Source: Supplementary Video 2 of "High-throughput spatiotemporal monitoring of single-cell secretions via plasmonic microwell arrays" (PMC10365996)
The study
The authors place single cells in microwells on a gold film pierced with nanoholes and coated with a capture molecule. Binding of secreted molecules to the surface changes the transmitted near-infrared light, which a camera records without any fluorescent label.

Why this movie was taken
It is one of the example maps from untreated mouse hybridoma cells (anti-CD45.1), used as a well-known IgG-producing line. The surface carries protein A/G, which captures IgG. This is a computed map, not a direct picture of the cell: each pixel shows the absolute intensity change since the first image, corrected with an empty reference well and smoothed. Colour runs from dark blue (0) to dark red (3000, camera intensity). Positions occupied by the cell are tracked by machine learning and removed from the map. The paper does not say what the dotted yellow circle marks. Images were taken every 10 min; elapsed time is printed. No scale bar.

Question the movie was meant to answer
Is bound IgG detected around a single hybridoma cell, and if so when, where, and how do its amount and area change over time?

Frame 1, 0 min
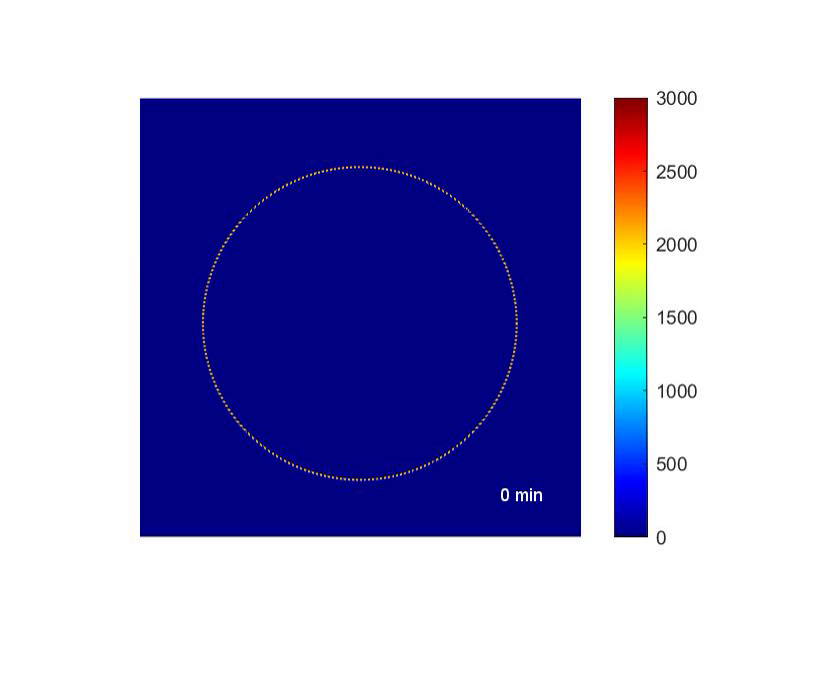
A single hybridoma cell, a fusion of an antibody-making B cell with a myeloma cell, sits in a microwell over a surface carrying protein A/G. Hybridomas in general secrete IgG continuously: heavy and light chains are folded and joined in the endoplasmic reticulum, glycosylated through the Golgi, and released by vesicles fusing with the plasma membrane. The freed IgG diffuses away, and protein A/G can catch it by its Fc region. Captured protein raises the refractive index at the nanoholes and so alters the transmitted light. Because diffusion competes with capture, the deposit should probably be densest near the cell and spread as nearby sites fill, so the map can probe when release becomes detectable, where the IgG lands, and how much accumulates.

At present the surface shows no change anywhere, inside or outside the dotted circle, as it must, since this image is the baseline from which later change is measured. The uniform zero therefore does not show that the cell is silent; it may already be secreting, and any IgG bound earlier would be subtracted out. The cell itself is not visible here, so its position cannot be read from this frame.

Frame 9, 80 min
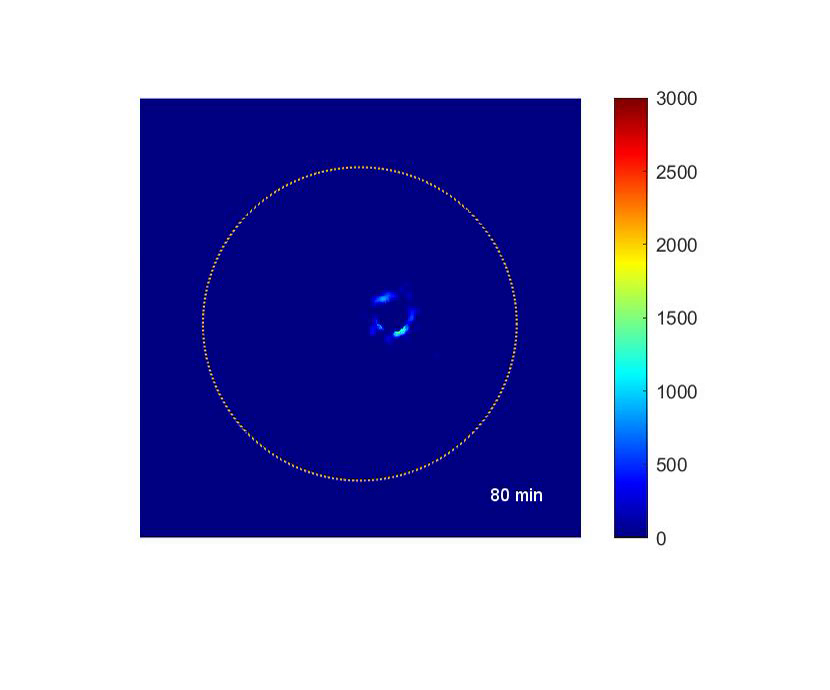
The hybridoma's surroundings have changed within the first 10 min, but only in a broken ring hugging a dark centre, probably the masked cell itself, off-centre within the dotted circle. This is where freshly released IgG would meet protein A/G at the highest concentration, so early local capture is plausible.

The signal does not yet behave like simple accumulation, however. Its strong patches shift around the rim, most of the ring nearly fades at 70 min, and a new arc on another side reaches roughly 1,000–1,500 units by 80 min. IgG held by protein A/G should come off slowly, and uneven secretion could explain where new patches form but not why old ones vanish. More likely, small movements or shape changes of the cell edge escape the mask and contribute much of this rim, since the map records a change of either sign. The surface farther out remains almost unchanged, so no clear outward spread of bound IgG is detectable yet.

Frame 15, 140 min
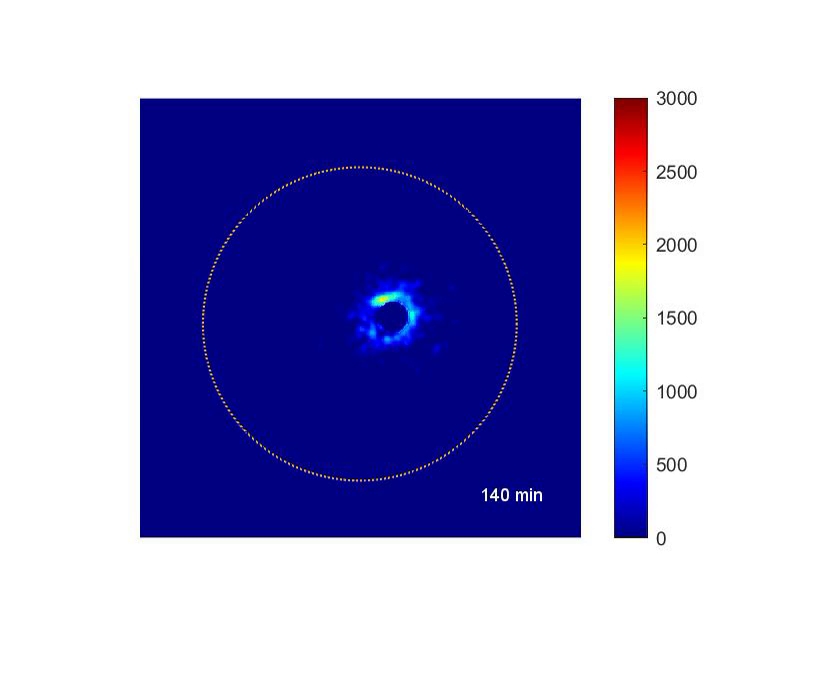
The hybridoma now appears to be depositing secreted IgG on the surrounding surface. By 120 min the broken rim has gained a patchy halo on all sides, and this persists and strengthens through 140 min. It reaches about half the width of the masked area beyond its edge on most sides, with scattered faint patches about twice as far. The signal is strongest beside the cell and weakens outward, as expected if protein A/G captures much of the IgG near its source while some diffuses farther before binding. Such a lasting halo is harder to explain by small edge movements than the earlier rim was, although thin protrusions or other adsorbed proteins remain possible.

The rim itself still mixes signals: the bright arc at 80 min is gone by 90 min, while one on the opposite side rises, dips at 110 min and reaches about 2,000 by 140 min. That side could be receiving more IgG, but polarised secretion is not established. The halo's late appearance probably marks enough IgG accumulating to be detected, rather than the start of secretion.

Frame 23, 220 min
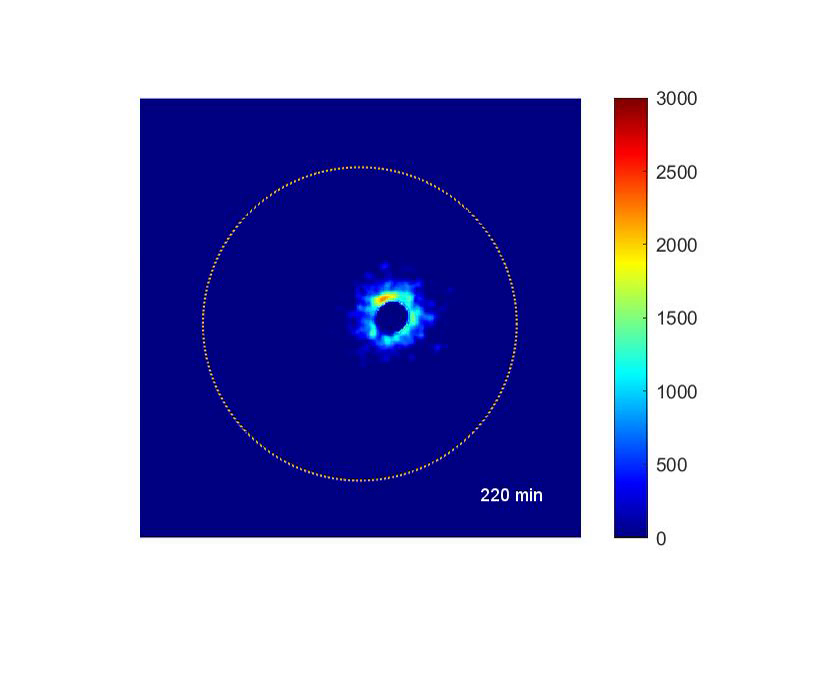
The hybridoma is probably still secreting, and captured IgG is both building up around it and reaching farther out. The summed halo signal roughly doubles over this interval. Much of the surface next to the cell rises from about 500–800 to 1,000 or more, and the halo's outer limit moves from about half to about 0.7 of the masked width beyond the cell. Protein A/G near the cell therefore seems not yet full. Continued release could lift weaker outer deposits into view, and some IgG may now travel farther before finding a free site; the map does not separate these.

The rise is uneven. The whole halo loses about a third of its signal at 150 min, recovers by 180 min and dips less deeply at 190 and 210 min. Tightly held IgG should not leave and return together, so these dips more likely reflect focus, baseline or cell-related optical changes than pulses of secretion.

The strongest arc now keeps to one side, reaching about 2,300. Its persistence makes greater local deposition more plausible, but a cell edge resting there could also contribute.

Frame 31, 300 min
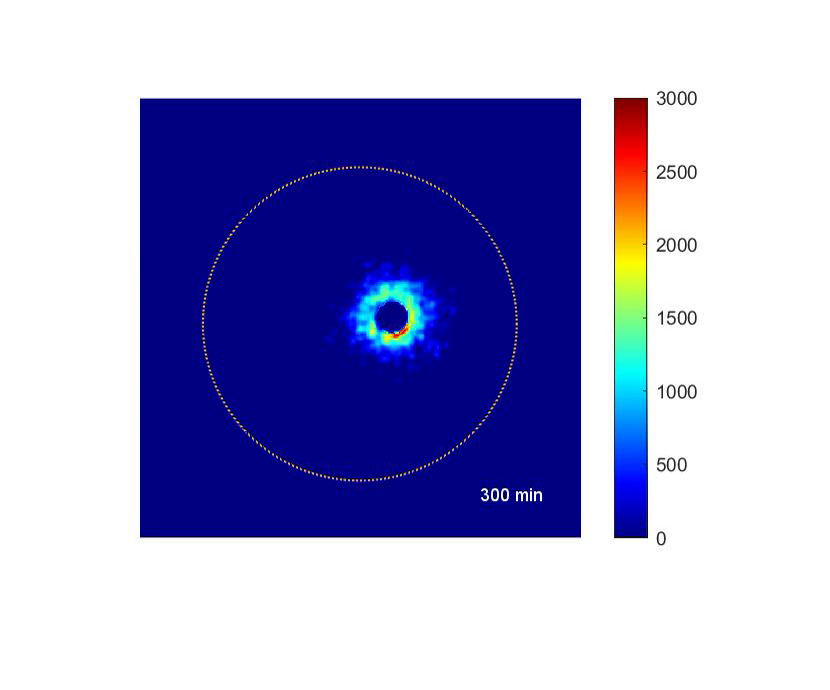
The hybridoma probably continues to secrete, and the well-covered zone of captured IgG is now widening as well as intensifying. Signal of about 1,000 or more, patchy at 220 min, now forms an almost continuous band a little over a third of a masked-cell width deep. It builds over successive frames, so it is stronger evidence than the faint outer patches, which flicker and extend noticeably only at 300 min, when the whole halo also brightens together. As binding sites beside the cell become occupied, more IgG may travel farther before protein A/G catches it. Continued release alone could also lift weaker outer deposits into view, so saturation is not shown.

The rim behaves differently. The arc that had seemed persistent peaks near 230 min and fades to about 1,500 or less, while another grows on the opposite side from about 260 min, reaching roughly 2,700. Slow release from protein A/G should not erase a deposit so quickly. The thin new arc hugs the mask, and in the companion optical recording of this well the cell shifts by about 5% of its diameter toward that side by 300 min, so the cell edge probably supplies most of this exchange. A weaker lasting deposit under the first arc is still possible, because the surface just outside it keeps most of its signal.

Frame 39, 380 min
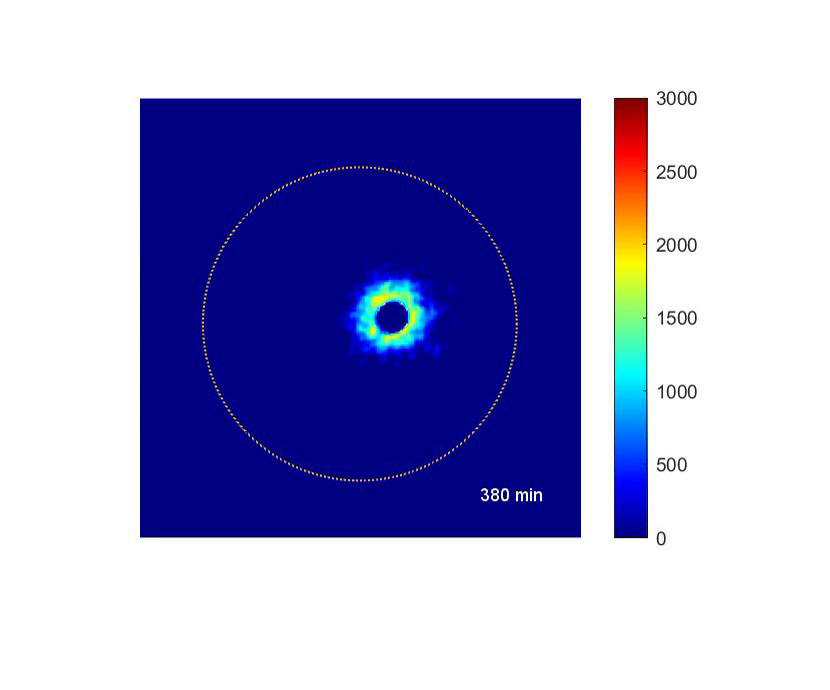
The hybridoma is probably still adding IgG to the surface beside it, but net accumulation over this interval is modest and partly hidden by swings of the whole halo, bright at 300, 330 and 360 min and dimmer between. The faint outer patches of 300 min largely vanish at 310 min, so that extension was not lasting spread. Beneath the swings, the near band climbs from about 1,000 to 1,200 on average, with patches approaching 1,900, and the zone above 1,000 deepens slightly, to somewhat over two-fifths of the masked-cell width. This slow widening fits protein A/G sites filling beside the cell while release continues. Slower secretion, or loss of IgG too dilute to register, could also limit growth, and the map cannot separate them.

The rim now changes within one or two frames, swapping between two opposite flanks: the 300 min arc fades at 310 min and returns at 320 min, the other flank reaches about 2,500 at 330–340 min, and the first brightens again to about 2,600 at 360–370 min before fading by 380 min. The companion optical recording shows the cell moving slightly back and forth in step with these changes, so small cell shifts, rather than relocating bound IgG, probably cause them.

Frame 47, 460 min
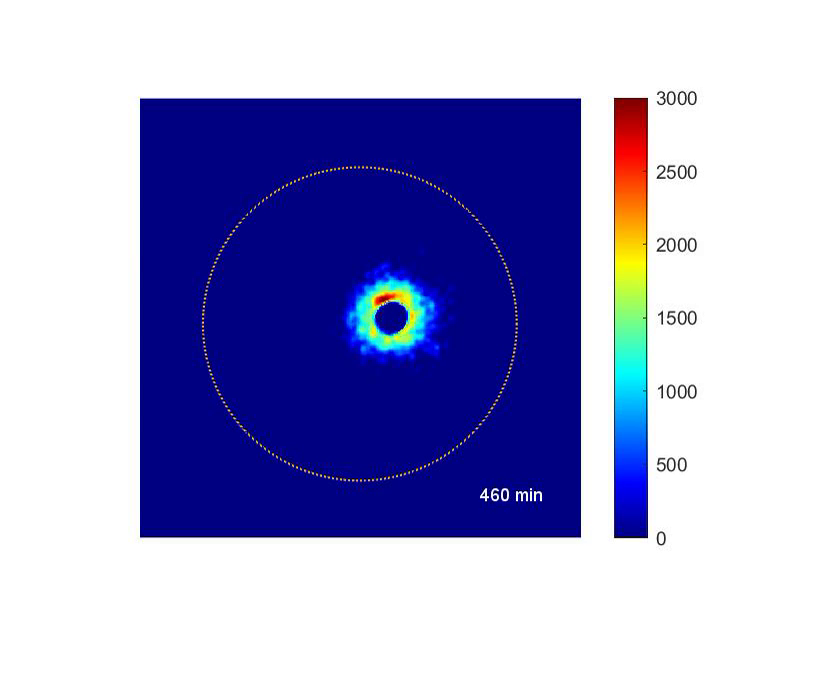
The hybridoma probably continues to secrete, and capture is more evident than in the previous interval. The summed halo signal rises by about a third: the band beside the cell fills in to about 1,200–1,800, the zone above 1,000 deepens from over two-fifths to just over half the masked width, and the faint outer limit moves out to about one masked width. The gain is present at every distance within the halo and is largely kept from 420 min onward. Continued capture near the cell fits this, with some IgG binding farther out as nearby sites become occupied.

The rim still shows both processes. One flank, near 1,900 at 380 min, reaches roughly 2,600 at 390 min, gives way to the opposite flank at 400 min, then climbs to about 3,000 at 420–440 min, dips at 450 min as the other flank flares again, and recovers by 460 min. Protein A/G should not lose and regain IgG so quickly, so the cell edge moving there probably supplies the fluctuating part; the companion optical recording shows the cell shifting slightly toward whichever flank brightens. The favoured arc is also thicker than the earlier ones and the surface just outside it stays brighter than on most other sides, so a local IgG deposit beneath the fluctuations is plausible, perhaps below a favoured release site.

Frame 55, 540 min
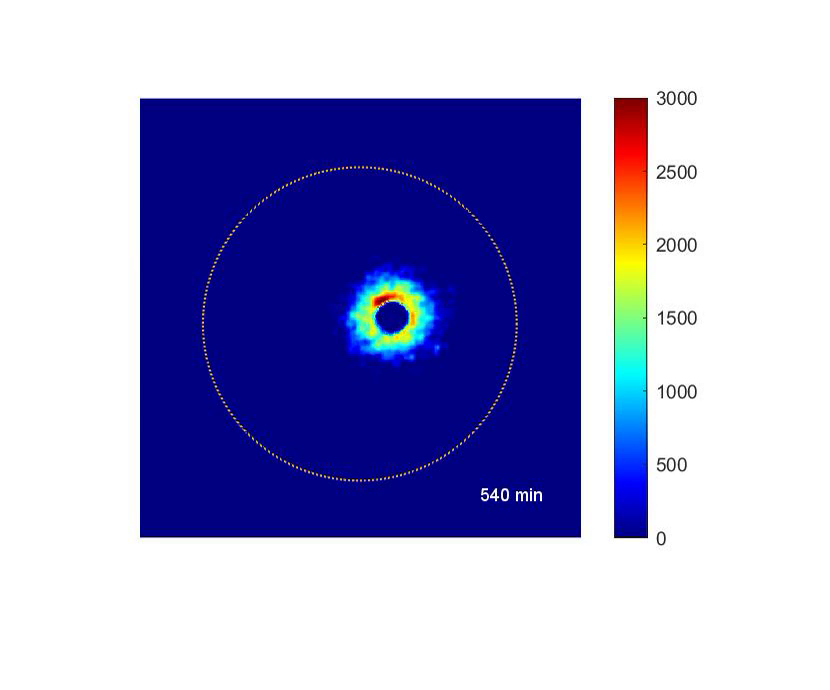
The hybridoma is probably still secreting, with a modest net gain in captured IgG that is proportionally larger toward the edge of the halo than beside the cell. The whole halo brightens and spreads at 490 and again at 520 min, but most of each rise is lost within 10–20 min, so these are optical swings more than bursts of release. What remains by 540 min is smaller: the near band averages about 1,500, against 1,400–1,450 at 460 min, the zone above 1,000 deepens from just over half to about 0.6 of the masked width, and the faint outer halo gains roughly a quarter to a third. Slower growth beside the cell than farther out fits nearby protein A/G sites becoming occupied, though slower secretion could also contribute. The inner band's continued rise argues against full saturation there.

At the rim, the long-favoured side stays near 3,000 until 520 min, yet the opposite side also flares to about 2,800 at 480 min and a neighbouring flank to about 3,000 at 530 min, when the favoured side weakens; by 540 min this has reversed. Such exchanges suggest small cell shifts, not moving IgG. Because the favoured side remained above about 2,000 even while dimmed, a steady local deposit beneath these fluctuations is still plausible.

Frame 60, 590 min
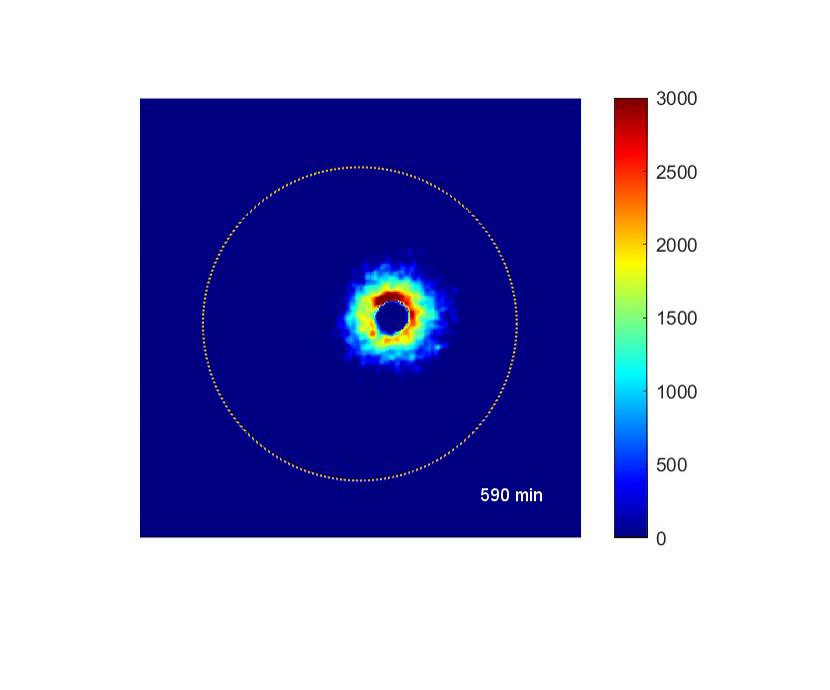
The hybridoma is probably still secreting, with captured IgG rising at every distance within the halo at once. After little change at 550 min, the summed signal climbs by about a third by 590 min. The inner band mostly reads 1,500–2,000, with patches near 2,300 on the side away from the favoured arc. The zone above about 1,000 widens from about 0.6 to 0.7 of the masked width, and a faint fringe extends a little more than one masked width on most sides at 580–590 min. This fits continued capture beside the cell while some IgG binds farther out. The jump is large for 10 min at 580 min, so part of it may be another brief optical swing, and two frames are too few to confirm lasting spread of the fringe.

The favoured arc thickens and lengthens from 560 min, and the neighbouring flank climbs to roughly 2,700 or more by 580–590 min. In the companion optical recording the cell shifts toward the favoured side from 560 min, by about 5% of its diameter at 570 min, so its edge probably explains part of the arc. The surface just outside the rim also brightens on that side, beyond the reach of so small a shift, which leaves room for a growing local deposit. The arc has reached the top of the scale, hiding any further rise or plateau.

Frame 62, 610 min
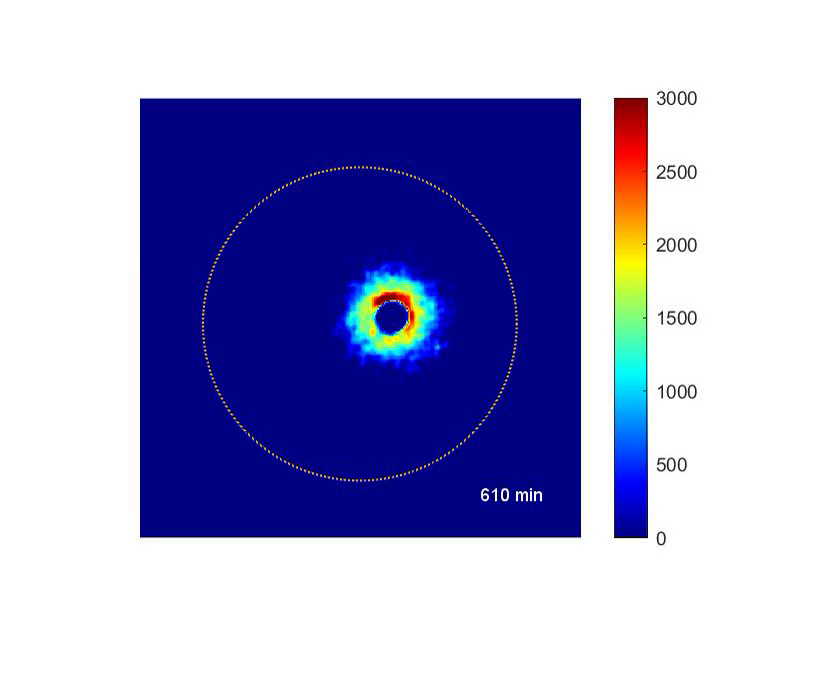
The hybridoma shows no clear net gain in captured IgG over these 20 min. The inner band slips slightly, mostly to about 1,500–1,900, and the patches near 2,300 on the side away from the favoured arc fade to around 2,000 or less. This is within the frame-to-frame variation seen earlier, so it does not show that secretion has stopped or that protein A/G is full. Tightly held IgG is unlikely to leave this fast, so some of the rise at 590 min was probably optical or came from the cell edge.

The arc and its neighbouring flank stay high, about 2,700 to 3,000, without another side flaring. That persistence modestly supports a local IgG deposit, though a cell edge resting there remains possible. The faint fringe also survives on most sides, with patches changing, so some IgG may be binding farther out, but its limit does not advance. Even after 10 h, detectable capture remains confined near the cell.

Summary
A hybridoma continuously makes and secretes IgG. Freed IgG diffuses from the cell, and protein A/G on the surface captures it by the Fc region, changing transmitted light. This movie maps that change, not secretion directly. From 10 to 80 min, signal is confined to a shifting rim that probably comes largely from the cell edge. By 120 min a patchy halo appears and then persists. From about 90 min to 600 min the summed signal grows nearly in proportion to time, as expected if one cell secretes steadily, with swings of roughly 10% between frames that are probably optical. Apparent bursts and pauses, such as the high frames at 300, 490 and 520 min and the dip at 610 min, are mostly such swings. The pattern of capture does change: the band beside the cell gains more slowly with time, while the outer halo gains faster. This fits sites near the cell gradually filling, so that later IgG travels farther before it binds, although the movie does not show full saturation. A related nanohole study of IgM-secreting hybridomas reports capture about 10 µm from the cell at 2 h and 30 µm at 6 h (PMC12021086).

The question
The movie answers this largely. A signal consistent with captured IgG surrounds the cell, first convincing at 120–140 min. It is strongest beside the cell and weakens outward, and most of the dotted circle, which matches the well's wall in the companion optical recording, stays unchanged even at 610 min. Amount and area both grow: the near band averages about 400 at 140 min, 1,200 at 380 min, 1,500 at 540 min and 1,750 at 610 min. The halo's outer limit moves from about half to just over one masked width beyond the cell, and the detectable area grows almost threefold between 140 and 610 min. The paper's map of a non-secreting cell shows no halo over 220 min, so a cell's presence alone does not produce one. Timing marks detection rather than the start of secretion. The movie alone does not prove that the bound material is IgG, and without a binding calibration or scale bar it gives neither molecule numbers nor absolute area. The rim is least reliable: in the companion recording the cell shifts by about 5% of its diameter, and the rim brightens on the side it moves toward. The top of the scale also hides the strongest arc.

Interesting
One flank is repeatedly the strongest, near 2,000 at 140 min and near 3,000 at 540 and 610 min. Much of its flicker follows small cell shifts, but the surface just outside the rim is also usually brighter there. That could mean polarised IgG release or a closer-lying cell edge; confidence is low to moderate. Simultaneous imaging of the cell outline, Golgi and secretory vesicles, then staining for surface IgG, would test it.

A small outlying patch keeps its place from about 120 min and strengthens to 610 min. It lies beside a small particle already present at 0 min in the companion recording, so IgG collecting at that debris, or an optical change of the particle, is likely. Another fixed spot beside the cell strengthens in place from about 130 min with no visible object there, and could be uneven protein A/G. Adding uniform IgG and staining for IgG and membrane would separate these.

The cell stays in place for 10 h, without dividing and with little change in size. Protein A/G might tether it through IgG on its membrane: IgG-secreting mouse hybridomas do carry surface IgG (PMC4552657), but tethering here is a guess. Comparing cell motion on surfaces with and without protein A/G would test it. How firmly the surface holds this antibody is also open, since a mouse IgG2a left a protein A-based array more readily than rabbit IgG did (PMC3179157).

